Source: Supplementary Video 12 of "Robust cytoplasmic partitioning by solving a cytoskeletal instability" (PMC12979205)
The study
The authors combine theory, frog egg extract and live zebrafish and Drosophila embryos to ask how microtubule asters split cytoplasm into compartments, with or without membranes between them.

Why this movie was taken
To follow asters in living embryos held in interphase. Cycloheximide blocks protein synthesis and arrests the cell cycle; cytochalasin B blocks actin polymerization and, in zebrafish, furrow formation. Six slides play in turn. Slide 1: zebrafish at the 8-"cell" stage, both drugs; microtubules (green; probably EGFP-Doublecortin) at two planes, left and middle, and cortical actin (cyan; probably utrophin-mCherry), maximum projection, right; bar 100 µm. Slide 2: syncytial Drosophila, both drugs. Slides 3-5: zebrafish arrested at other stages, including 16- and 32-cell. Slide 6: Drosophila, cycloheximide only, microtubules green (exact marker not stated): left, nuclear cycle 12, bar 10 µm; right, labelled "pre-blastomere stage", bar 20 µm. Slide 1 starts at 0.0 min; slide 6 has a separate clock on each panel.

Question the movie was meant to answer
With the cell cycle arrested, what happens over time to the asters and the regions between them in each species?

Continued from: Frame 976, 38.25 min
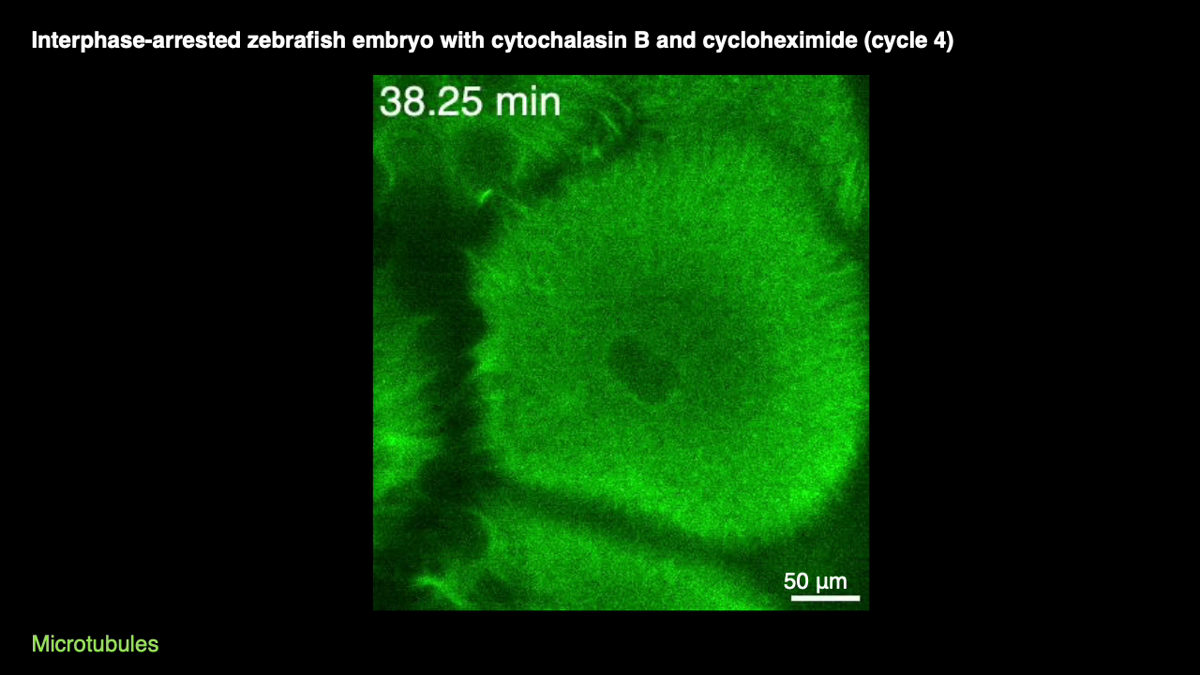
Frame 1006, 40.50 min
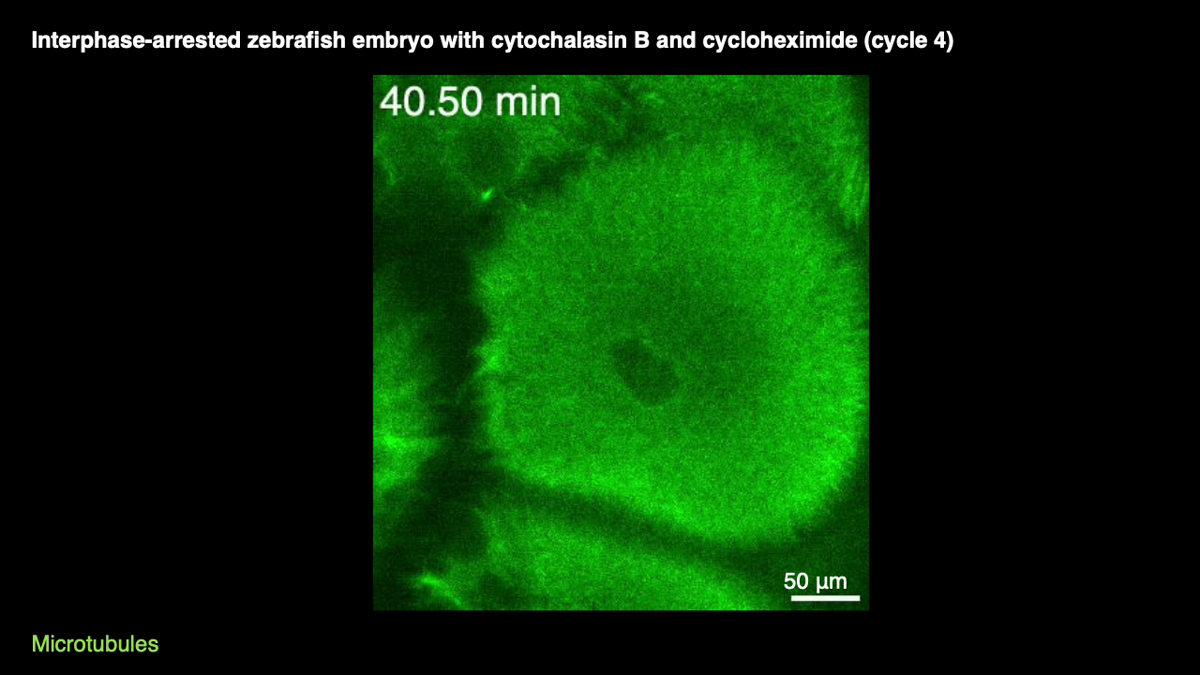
The merged aster has settled: over these last two minutes it neither splits again nor invades its neighbours. The two-lobed nuclear body keeps its shape and place, with no sign of breakdown or spindle assembly, so the interphase arrest is holding. The single radial array, in place since about 18 min, now looks like an end state rather than a passing stage.

The outer borders also hold. Along the left one, microtubule tufts at the domain's edge shift slightly, and a faint strand may reach into the gap, but nothing fills it. Microtubules are therefore still reorganizing there, which suggests that something in the gap stops them rather than a loss of growth. A lack of cytoplasm is one explanation and membrane another, and this marker cannot separate them.

The microtubule-sparse centre extends well to one side of the nuclei, so the aster may be organized around centrosomes lying beside them or out of plane, although this marker cannot show that.

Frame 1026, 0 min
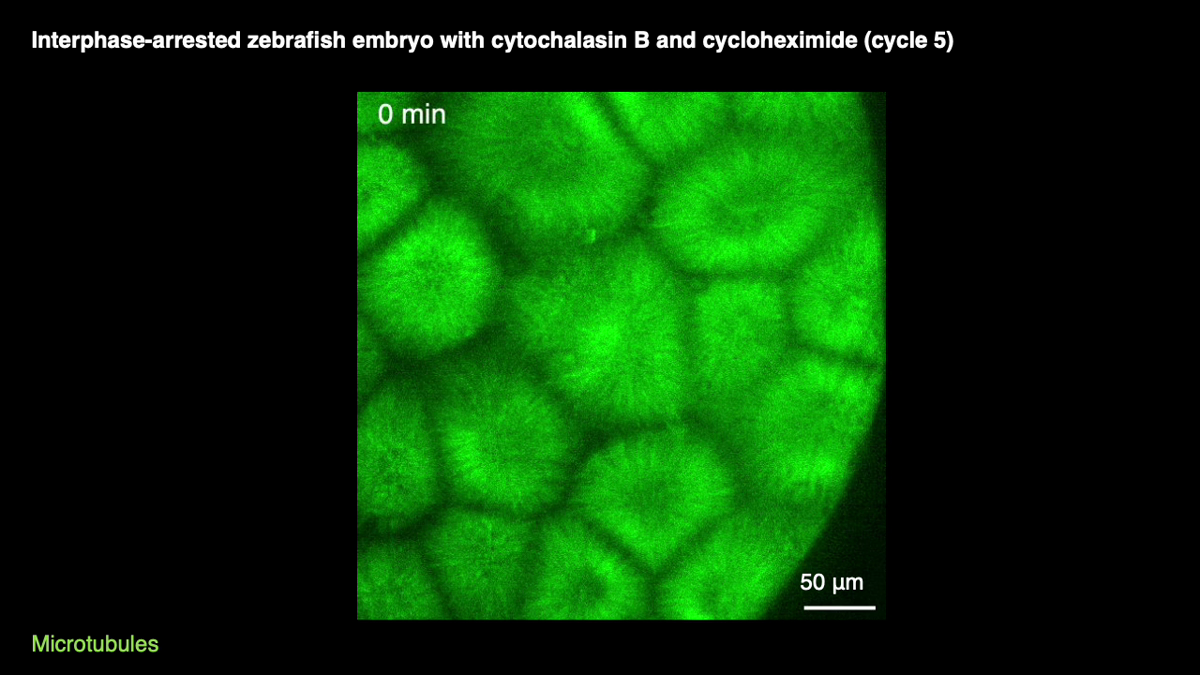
The cycle 4 embryo kept its merged aster, two-lobed nuclear body and outer borders to the end of its sequence at 42.75 min. The movie now shows a cycle 5 embryo, whose cytoplasm is already split among roughly 15 asters in view. Each extra division shares the same cytoplasm among more centres, so most territories are only about 60–140 µm across, against about 150 µm per compartment at the start in cycle 4. Microtubules fan radially to nearly every edge and no spindles are evident, so most asters appear to be in interphase.

The borders are unequal. Some are dark, continuous bands about 10 µm wide, with signal some 35-40% below their flanks, while others are shallower. The faintest lies between the small compartment beside the central aster and its lower neighbour near the embryo's edge, at about 18%; the small compartment's bands toward the central aster and toward its other neighbour at the edge are near 25%. The elongated territory above them has a stretched, microtubule-poor centre, perhaps from separating centrosomes or two asters already joined. If border strength or cleavage age decides survival, the faint ones should fail first, probably between sisters.

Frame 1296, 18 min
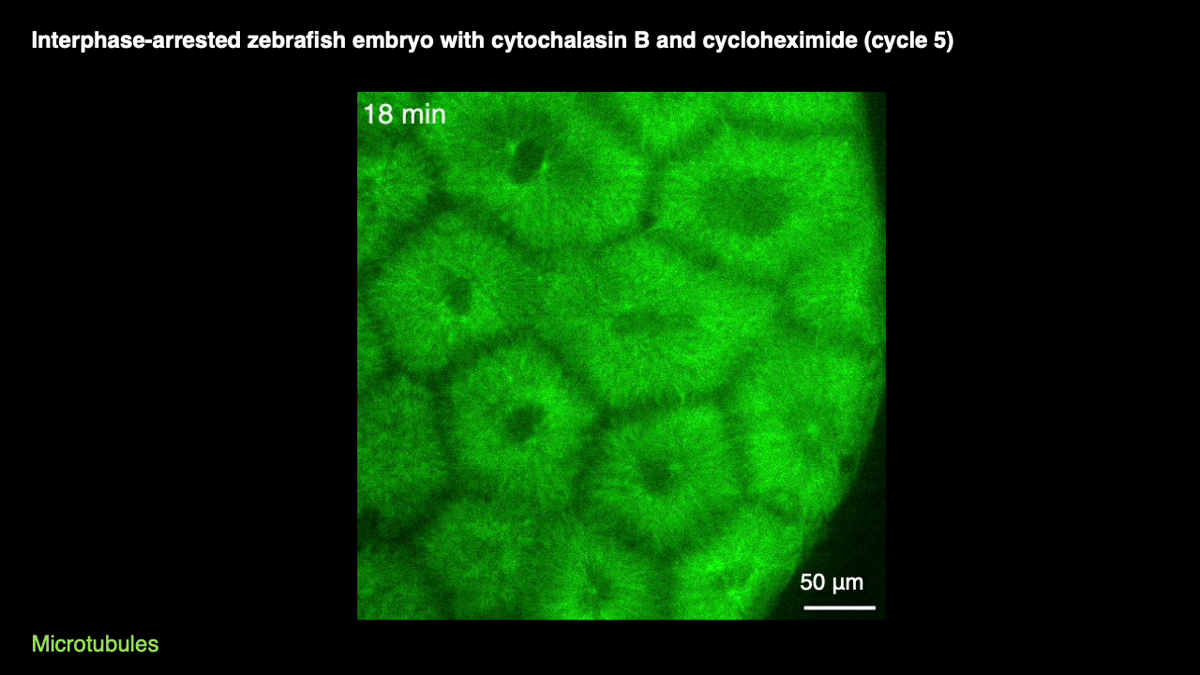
Asters again merge where a border fails, and the cytoplasm is left with fewer, larger territories. The central aster and the small compartment beside it lose their shared band by about 6–8 min, and by 18 min one array surrounds a stretched, microtubule-poor centre, perhaps two centres inside it. The small compartment's microtubule ring, probably around a nucleus, is gone by 12 min, but its unmerged neighbour at the embryo's edge loses a similar ring by then, so nuclei may simply have left the plane. The faint lower border toward the edge, which I expected to fail first, thins to about half by 14-16 min and then recovers, so initial faintness was a poor predictor. The border with the elongated territory above likewise falls to a third by 10 min and partly returns. Some borders are thus only transiently bridged, or shift in depth. The gap between the central aster and its left neighbour fades steadily to about a third of its starting contrast, while most other borders hold.

Nuclei become clearer as arrest continues. In the upper territory, one enlarges between two bright foci, probably its separated centrosomes. Below the left neighbour, two dark bodies become one by about 14–18 min, suggesting nuclei meeting inside one aster, though one could have left the plane.

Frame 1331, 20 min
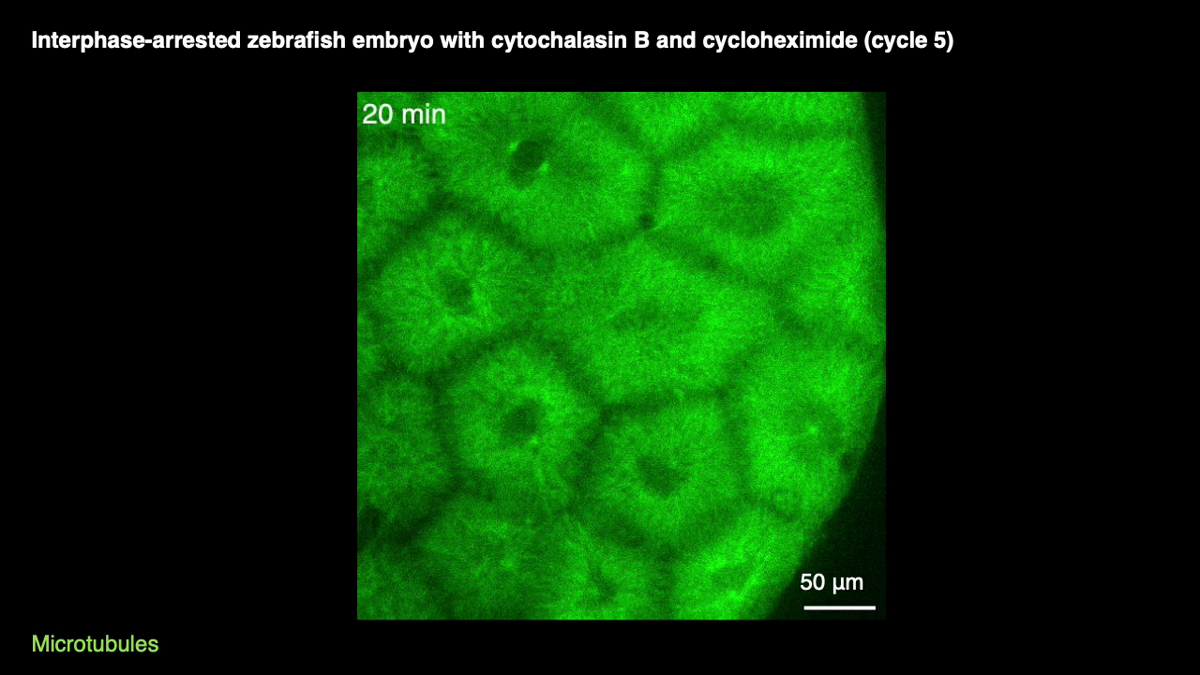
The remaining borders hold for these two minutes, and the arrested asters mainly reorganize inside their territories. In the merged central territory, the stretched microtubule-poor centre fades at about the same size and place, so the two centres have not visibly drawn closer. Microtubules may be filling in between them, or the centre may be leaving the plane. Microtubules still blur the gap toward the left neighbour, yet that neighbour keeps its own radial array around its own central body. The two arrays therefore touch or overlap there without one having taken over the other.

In the upper territory, the nucleus stays between its two bright foci and no spindle forms, as expected if the interphase arrest is holding. Near the embryo's edge, one aster's bright focus, probably its centrosome, stands out more clearly against a sparser centre, although a small focal shift could do the same.

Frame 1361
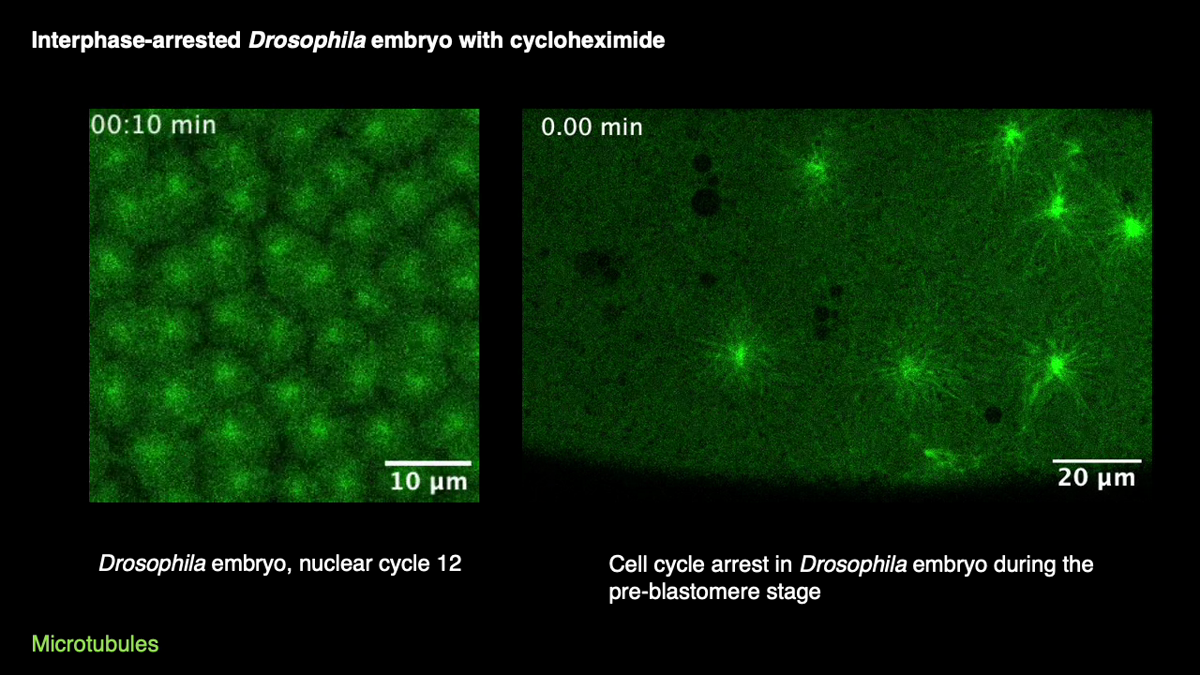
The movie now turns to fly embryos given only cycloheximide, so actin should still assemble, and shows how aster crowding changes the way a shared cytoplasm is divided. At the pre-blastomere stage (probably pre-blastoderm), eight or so asters each send fine rays about 10 µm outward and leave much of the cytoplasm with no resolvable microtubules. They sit some 35–40 µm apart below, but only about 18–20 µm apart in the upper cluster. Most are too far apart for their visible rays to meet, so no borders form. The round dark bodies are probably yolk or lipid.

By nuclear cycle 12, foci lie only about 6–8 µm apart, and their microtubule haloes abut along darker bands. These could mark local pruning or repulsion, although cortical actin and membrane may help here. Some close foci may be two centrosomes of one nucleus. Without cytochalasin, the test is whether either array merges, spreads or stays put.

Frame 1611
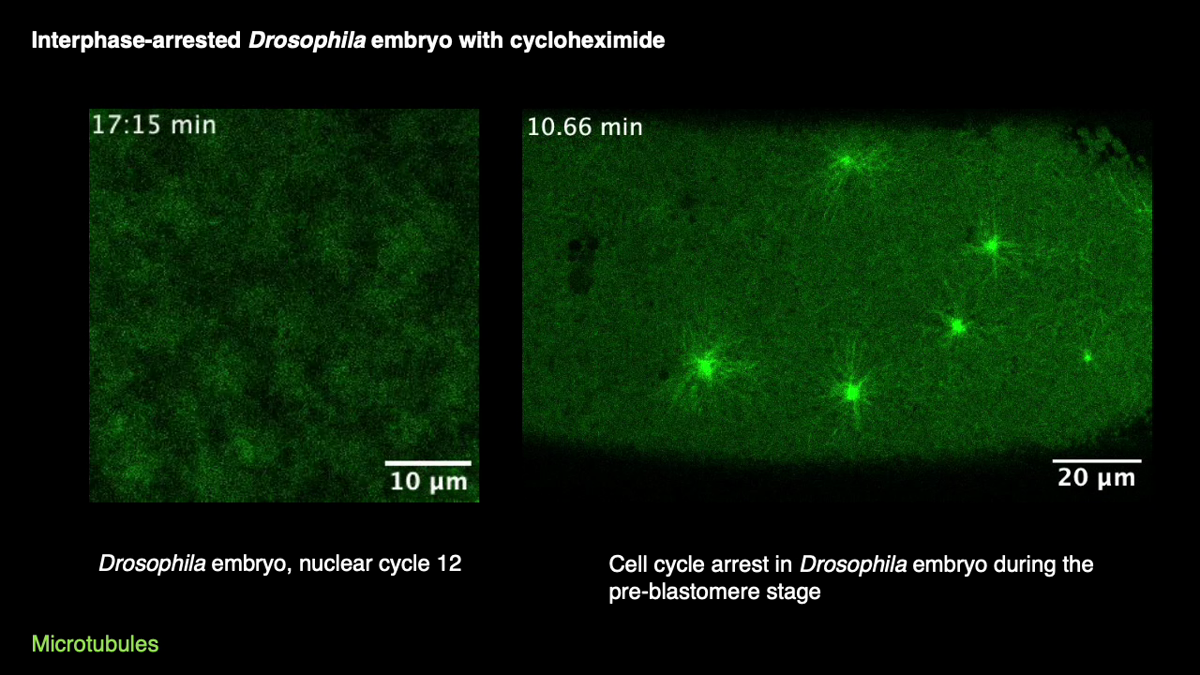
Fly asters stay separate without cytochalasin too, and in the pre-blastoderm embryo one array becomes two. Its focus is already doubled by 1.8 min. At 3.6 min the foci flank a rounded, microtubule-poor area, probably a nucleus, then move from about 12 µm apart to 20 µm by 5.3 min and, more slowly, 28 µm by 10.7 min. No spindle is evident, so this probably reflects centrosome separation without mitosis; centrosomes keep duplicating in interphase-arrested fly mutants (PMC10911390). Repulsion between the new asters could drive the spreading, which slows as fewer microtubules overlap. Neighbours keep short-rayed arrays about 20–38 µm apart, while the aster nearer the pole shrinks to a small focus, perhaps leaving the plane.

In cycle 12, foci keep about 6 µm nearest spacing through about 15 min without visible merging. The darker bands between them become shallower over this time while the foci are still sharp, so microtubules may be easing across the borders, although a slow focal shift could do the same. By 17 min foci and borders have faded into haze; focal drift is likely, although microtubule loss is possible, so their final state is unresolved.

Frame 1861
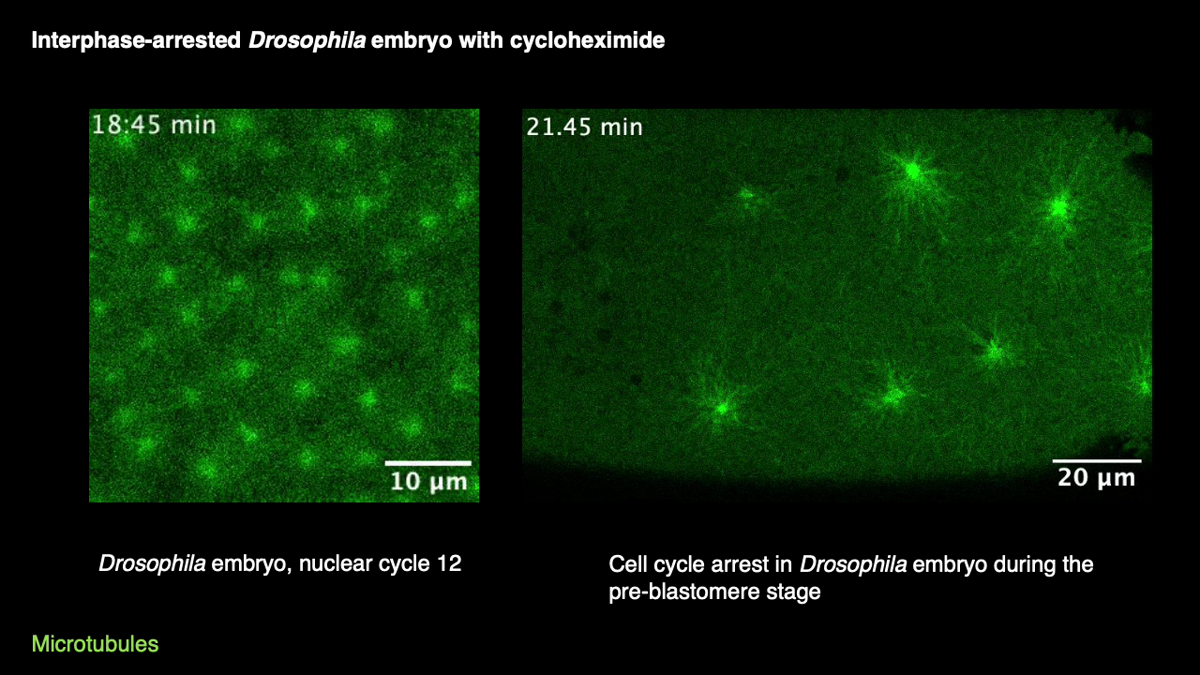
The fly asters stay separate and settle into more even spacing. In the pre-blastoderm embryo, the pair nearest each other at 10.7 min moves from about 20 to 36 µm apart, and most neighbours end roughly 34–39 µm apart. The duplicated pair stops spreading and draws slightly together, from about 28 to 23–25 µm between 14 and 19 min. Repulsion where fine rays overlap could space the others, but it would not bring this pair closer. Most arrays also shift toward the pole, so cytoplasmic flow or spreading into emptier cytoplasm probably contributes.

Asters also move through depth: the polar focus fades by 14.3 min, then regains rays near the edge, while two small clusters appear away from the pole from about 12 min. One fades by about 19 min and the other becomes a weak, faint array. They may have risen from deeper cytoplasm or be free centrosomes.

In cycle 12, distinct foci are back by 18:20 at similar spacing, so the earlier haze was mostly focal. The darker bands between them return shallower than at the start and the haloes are more compact, perhaps from weaker borders or a different plane. That sequence ends at 18:45, leaving later stability untested.

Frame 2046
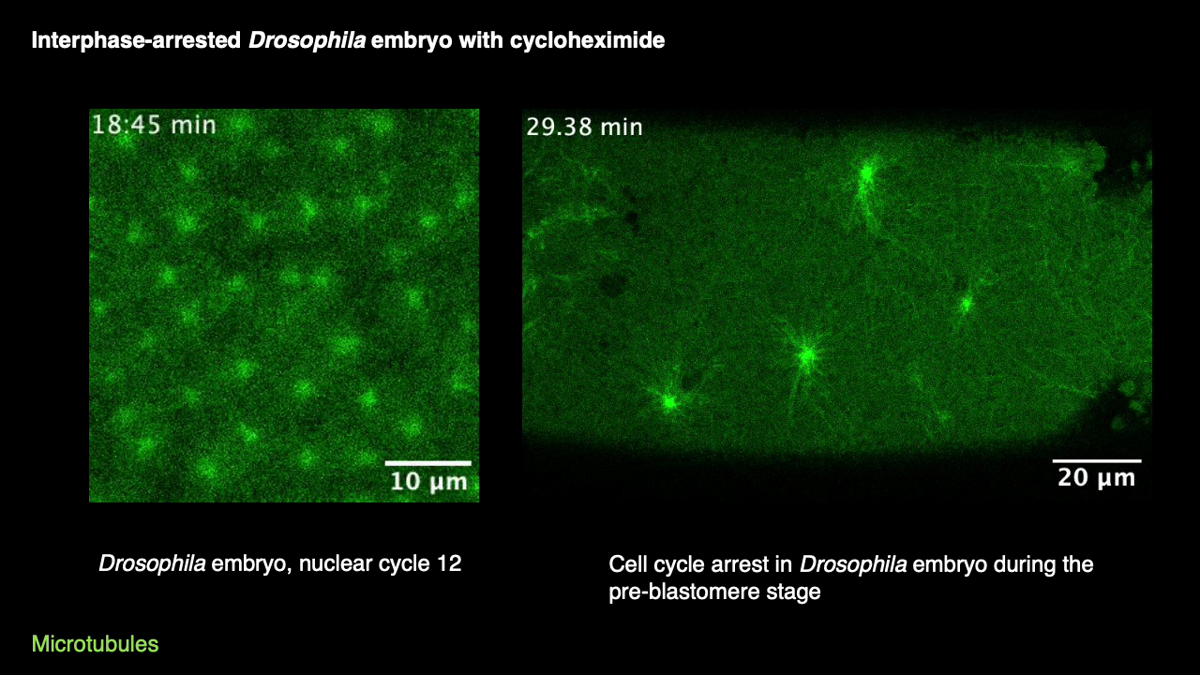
The duplicated fly asters resume separating, so their earlier halt near 25 µm was only a pause. From about 22.5 min they move steadily apart to roughly 38 µm by 29.4 min, while the aster on the pair's other side is approached from about 39 to 34 µm. No aster takes over another. Repulsion may contribute at first, but in fly explants it fades beyond about 30 µm (PMC10911390), and the movement is one-sided. One member of the pair moves about 18–20 µm away from the pole, along with neighbours that shift about 10–12 µm, while its sister moves only about 5 µm. This reverses the earlier shift toward the pole, so cytoplasmic flow probably carries the arrays at different rates.

Several asters look lopsided, with the one near the upper edge ending in a comet-like bundle pointing inward, perhaps because the cortex limits growth or flow combs its rays. The small polar aster leaves at the edge by about 23.5 min and the larger one above it fades there by about 28 min; small foci come and go, and a curved, unfocused microtubule mesh appears far from the pole. The embryo's outline narrows as well, so some of this probably reflects a changing focal plane. Cycle 12 has no new data.

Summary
Both embryos partition shared cytoplasm with microtubule asters, but arrest exposes opposite stabilities. Zebrafish asters fill territories tens to over 100 µm wide and meet at microtubule-poor bands. In slide 1, some bands fill within about 9–16 min, and the matching cortical actin gaps close or narrow minutes later. In slide 3, spindles finish mitosis, sister asters form bands by 8–12 min, and these fail one by one between about 16 and 32 min while most older borders persist. In cycle 4, two asters become one radial array by about 18 min and their nuclei meet; in cycle 5, the central pair merges by 6–8 min, while other borders blur and partly recover. Self-amplifying microtubule growth probably drives this invasion; what protects the surviving borders is not shown.

Fly asters have short rays and remain separate. With both drugs, more asters come into view and their density evens out by about 34 min, then they hold to 92 min while weakening. With cycloheximide alone, one pre-blastoderm array becomes two, which reach about 38 µm apart by 29.4 min. Short-range repulsion probably helps to space them, but cytoplasmic flow carries them too.

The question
The movie answers this partly. The outcomes are clear: zebrafish asters invade and merge across some borders (slide 1, 0–22.5 min; slide 3, 12–35 min; cycle 4, 0–18 min; cycle 5, 0–8 min), leaving fewer, larger territories. Fly asters keep or even out their spacing without visible takeover (slide 2, 0–92 min; pre-blastoderm, 0–29.4 min). Cycle 12 shows no visible merging, but its borders become shallower, and focal haze and its end at 18:45 limit that result.

The cause is not settled. No membrane marker shows why some zebrafish borders survive, and growth or nucleation was not measured. The species also differ in aster size, spacing and, in slide 6, drug treatment.

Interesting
1. Zebrafish border survival often tracks cleavage age. Sister borders fail first in slide 3, where lineage is visible, but an older border also loses over half its contrast by 35 min, and initial faintness predicted poorly in cycle 5. Membrane is a doubtful explanation, because cytochalasin-treated embryos in this study show bands that look dark in a lipid stain over much of the dome. Confidence in the age trend is moderate; image membrane and microtubules from the preceding division, then cut borders of known age by laser.

2. Zebrafish nuclei come together after their asters merge: in cycle 4 from roughly 100 to 30 µm apart between 4.5 and 11 min, and probably in slide 1's left-hand territory, from about 155 to 55 µm. The cycle 4 approach is clear, but dynein pulling is a guess and fusion is unresolved. The study lists dynein inhibition among perturbations that enhance invasion, so inhibit dynein only after the boundary is lost, and label nuclear envelope and DNA.

3. A fly array becomes two without a visible spindle, and the foci separate to 28 µm, draw back to about 23–25 µm, then part to 38 µm. The movement is clear, but only the early spreading fits short-range repulsion; later, one focus moves with its neighbours while its sister lags, as flow would produce. Track centrioles, nuclei and cytoplasmic particles in three dimensions, and ablate one focus to see whether its partner stops moving.

